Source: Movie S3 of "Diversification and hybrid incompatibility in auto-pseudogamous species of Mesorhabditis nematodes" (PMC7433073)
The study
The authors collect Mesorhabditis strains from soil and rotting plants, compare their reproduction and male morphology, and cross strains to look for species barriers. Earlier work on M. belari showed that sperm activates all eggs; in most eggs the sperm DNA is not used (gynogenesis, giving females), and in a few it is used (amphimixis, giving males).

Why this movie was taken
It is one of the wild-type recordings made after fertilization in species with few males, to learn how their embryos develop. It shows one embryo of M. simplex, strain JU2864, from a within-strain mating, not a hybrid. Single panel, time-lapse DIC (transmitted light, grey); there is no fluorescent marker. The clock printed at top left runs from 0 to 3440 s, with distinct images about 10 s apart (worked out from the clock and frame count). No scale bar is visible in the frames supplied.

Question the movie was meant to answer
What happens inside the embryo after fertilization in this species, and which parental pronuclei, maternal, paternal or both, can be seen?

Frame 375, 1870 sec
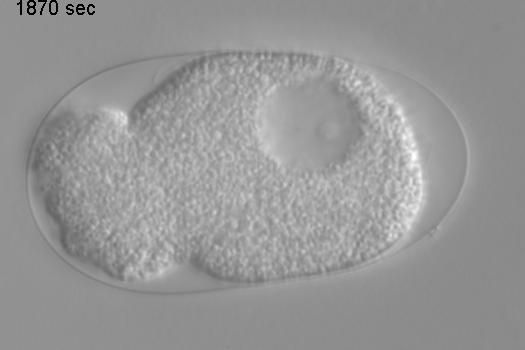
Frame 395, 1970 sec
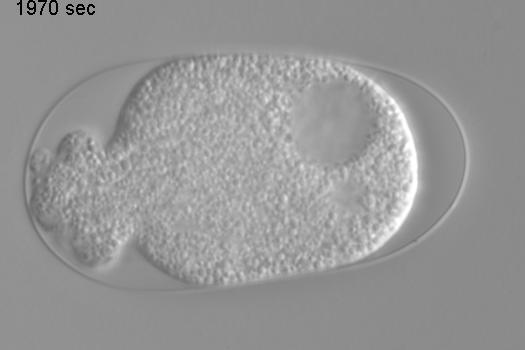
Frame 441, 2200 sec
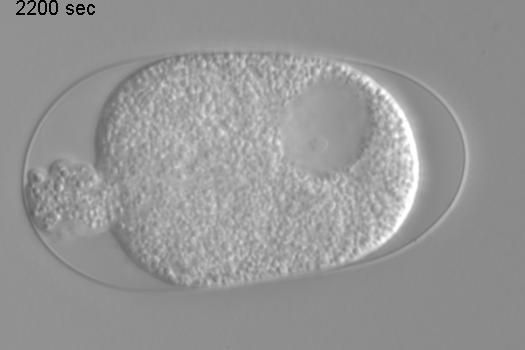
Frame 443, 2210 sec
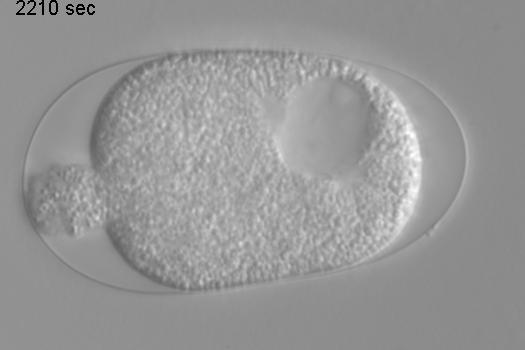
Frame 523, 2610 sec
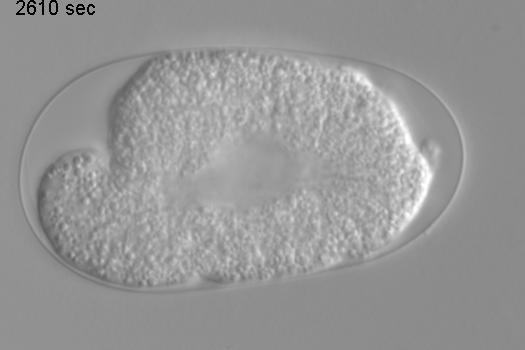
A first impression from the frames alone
A probable aster not attached to any visible nucleus is captured by the lone pronucleus, and the patches then move to opposite sides. At 1960-1970 s the aster-like patch is clearly separate from the pronucleus. By 2060 s it touches the pronucleus. At 2210 s patches lie roughly a quarter-turn apart (mid-embryo side and lower edge), and by 2360 s they are nearly opposite. In C. elegans, sperm centrosomes are normally tethered to the paternal pronucleus. Without an expanded paternal pronucleus, the centrosomes may have to detach from the sperm chromatin, find the maternal envelope and finish separating on it. The positions are seen; centrosome identity and capture are inferred.

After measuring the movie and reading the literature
Sperm asters sit on the lone egg nucleus
In one worm embryo that discards the sperm DNA, two clear patches (probably the sperm's asters) flank the egg nucleus within 10 seconds of each other after a refocus, already about 145 degrees apart, and then shift around it in the same direction, so the movie does not show one being caught or the pair spreading before about 2470 s.

Three tests this claim needs are missing: depth, a centrosome marker, and a second M. simplex gynogenetic embryo. Everything below is one embryo, seen in one plane.

In Mesorhabditis gynogenesis the sperm activates the egg and its DNA is set aside, yet the first division still needs sperm centrioles. The first reader saw a clear patch, likely an aster, lying free near the single pronucleus, then joining it, and two patches then moving to opposite sides.

The patches are real. A granule-poor area with radiating fibres lies off the pronucleus outline at 1970 s and touches it by 2000 s. By eye the two patches continue into the poles of the elongated clear zone. Calling them asters is an inference.

The claimed separation does not hold in its window. The second patch is present at 1980 s, already 146 degrees from the first. In 44 of 50 frames to 2470 s the separation averages 142 degrees (SD 6) and drifts slightly down; a second method agrees at frames 401-429. Both patches shift the same way by about 40 degrees. The reported quarter-turn at 2210 s measures 132 degrees. They do approach 176 degrees by 2550 s, as the clear zone elongates (weak). Whether nucleus or embryo turns with them is untested.

Capture cannot be told from refocusing. Sharpness jumps between frames 391 and 395 and image change settles only by 401; the pronucleus slice is smallest where the gap is widest. Against that, much of the gap closes at nearly steady sharpness, and the centre distance falls from 64 to about 56 px, so a modest real approach is possible (about 0.3). No free aster could be followed earlier.

Other movies do not rescue the claim: none of four shows a free stage. The M. belari gynogenetic embryo has a patch on the pronucleus edge in 12 of 13 late sampled frames. The hybrid control failed: segmentation leaked in 4 of 22 frames and marked patches there too, so the measurement is not aster-specific.

The biology is already in the source paper. Fig. 2C shows, in this species, two tubulin asters at two sides of the maternal nucleus with condensed sperm DNA elsewhere. In C. elegans, centrosomes from anucleate sperm meet the oocyte pronucleus, and sisters separate even without a nucleus, which weakens the suggested need for the maternal envelope.

What is left is an unreported timing detail: an already wide pair shifting together before breakdown. A 3D recording with tubulin, centriole and DNA markers, begun before 1900 s, would settle whether attachment is sequential.

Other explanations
1. True capture of a free aster at 1970-2000 s (about 0.3). For: gap and centre distance shrink over consecutive frames, part of it at nearly steady sharpness. Against: coincides with the refocus; the other patch already touches at 1980 s; no free approach could be followed earlier, though the focal plane then may simply have missed it.
2. Asters still separating on the envelope in the claimed window (about 0.07). For: left patch moves to the anterior side; late widening after 2500 s. Against: separation slope -1.9 deg per 100 s to 2470 s. Out-of-plane separation not excluded.
3. Patch is the condensed sperm nucleus or a small paternal pronucleus (about 0.04). Against: radial fibres, no envelope outline, continues into a spindle pole; Fig. 2C shows sperm DNA apart from the asters.
4. Non-aster clear cytoplasm or corners of a distorted pronucleus (about 0.05). For: the same segmentation marks patches beside the distorting hybrid pronucleus. Against: radial fibres and persistence in 44 of 50 frames here.

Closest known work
Nearest: PMC7433073 (source, opened): same species and mode; Fig. 2C shows asters on the maternal nucleus with sperm DNA aside. Differs: fixed, no dynamics.
PMC10627822 (opened): C. elegans eggs fertilized by emb-27 anucleate sperm; centrosomes without a sperm pronucleus 'migrate toward the cell center and meet the oocyte pronucleus'. Same kind of event as the proposed capture, with markers. Differs: sperm DNA absent rather than set aside. Sister centrosomes also separate in enucleated embryos, so the maternal envelope is not required there.
PMC7072840 (opened): review; sperm-aster microtubules capture the female pronucleus by dynein in C. elegans. Turning of the centrosome pair with the joined pronuclei is established knowledge; the passage returned was cut off before it. Differs: male pronucleus present.
PMC10456839 (opened): M. belari gynogenetic eggs keep sperm DNA condensed; no aster tracking in the passages read.
PMC11258339 (opened): maternal centrioles in parthenogenetic nematodes; different source.
PMC5838244 (search result only, not opened).
Not opened: Grosmaire et al. 2019 (M. belari), cited by the source, which may describe the asters.
LEFT AS NEW: only the live timing in one embryo (wide pair from 1980 s, same-direction shift of about 40 deg).

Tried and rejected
Circle-fit ring profile: the circle slipped inside the pronucleus at most frames from 443 to 501, so those angles were discarded; frames 401-429 agree with the replacement segmentation and frames 503-511 are reported as weak evidence of late widening. Two scripts crashed (memory, and a zero-result error probably from hole-filling); corrected in a check.
Correction to my first draft: fragments found before the refocus are not all small. They reach 526 px (frame 369), 468 px (frame 327) and 307 px (frame 357) in 11 sampled frames. Size alone therefore does not identify an aster; the argument rests on stable angle, fibres and fate. Before the refocus the angles scatter.
Hybrid S6: core leaked into background in 4 of 22 frames (radii 127-140 px), and two-sided patches about 141-153 deg apart appear at frames 273 and 281; by eye these coincide with a distorting pronucleus. Not usable as a negative control.
The first reader's 'quarter-turn to opposite' between 2210 and 2360 s was rejected by the angles (132 and 136 deg).

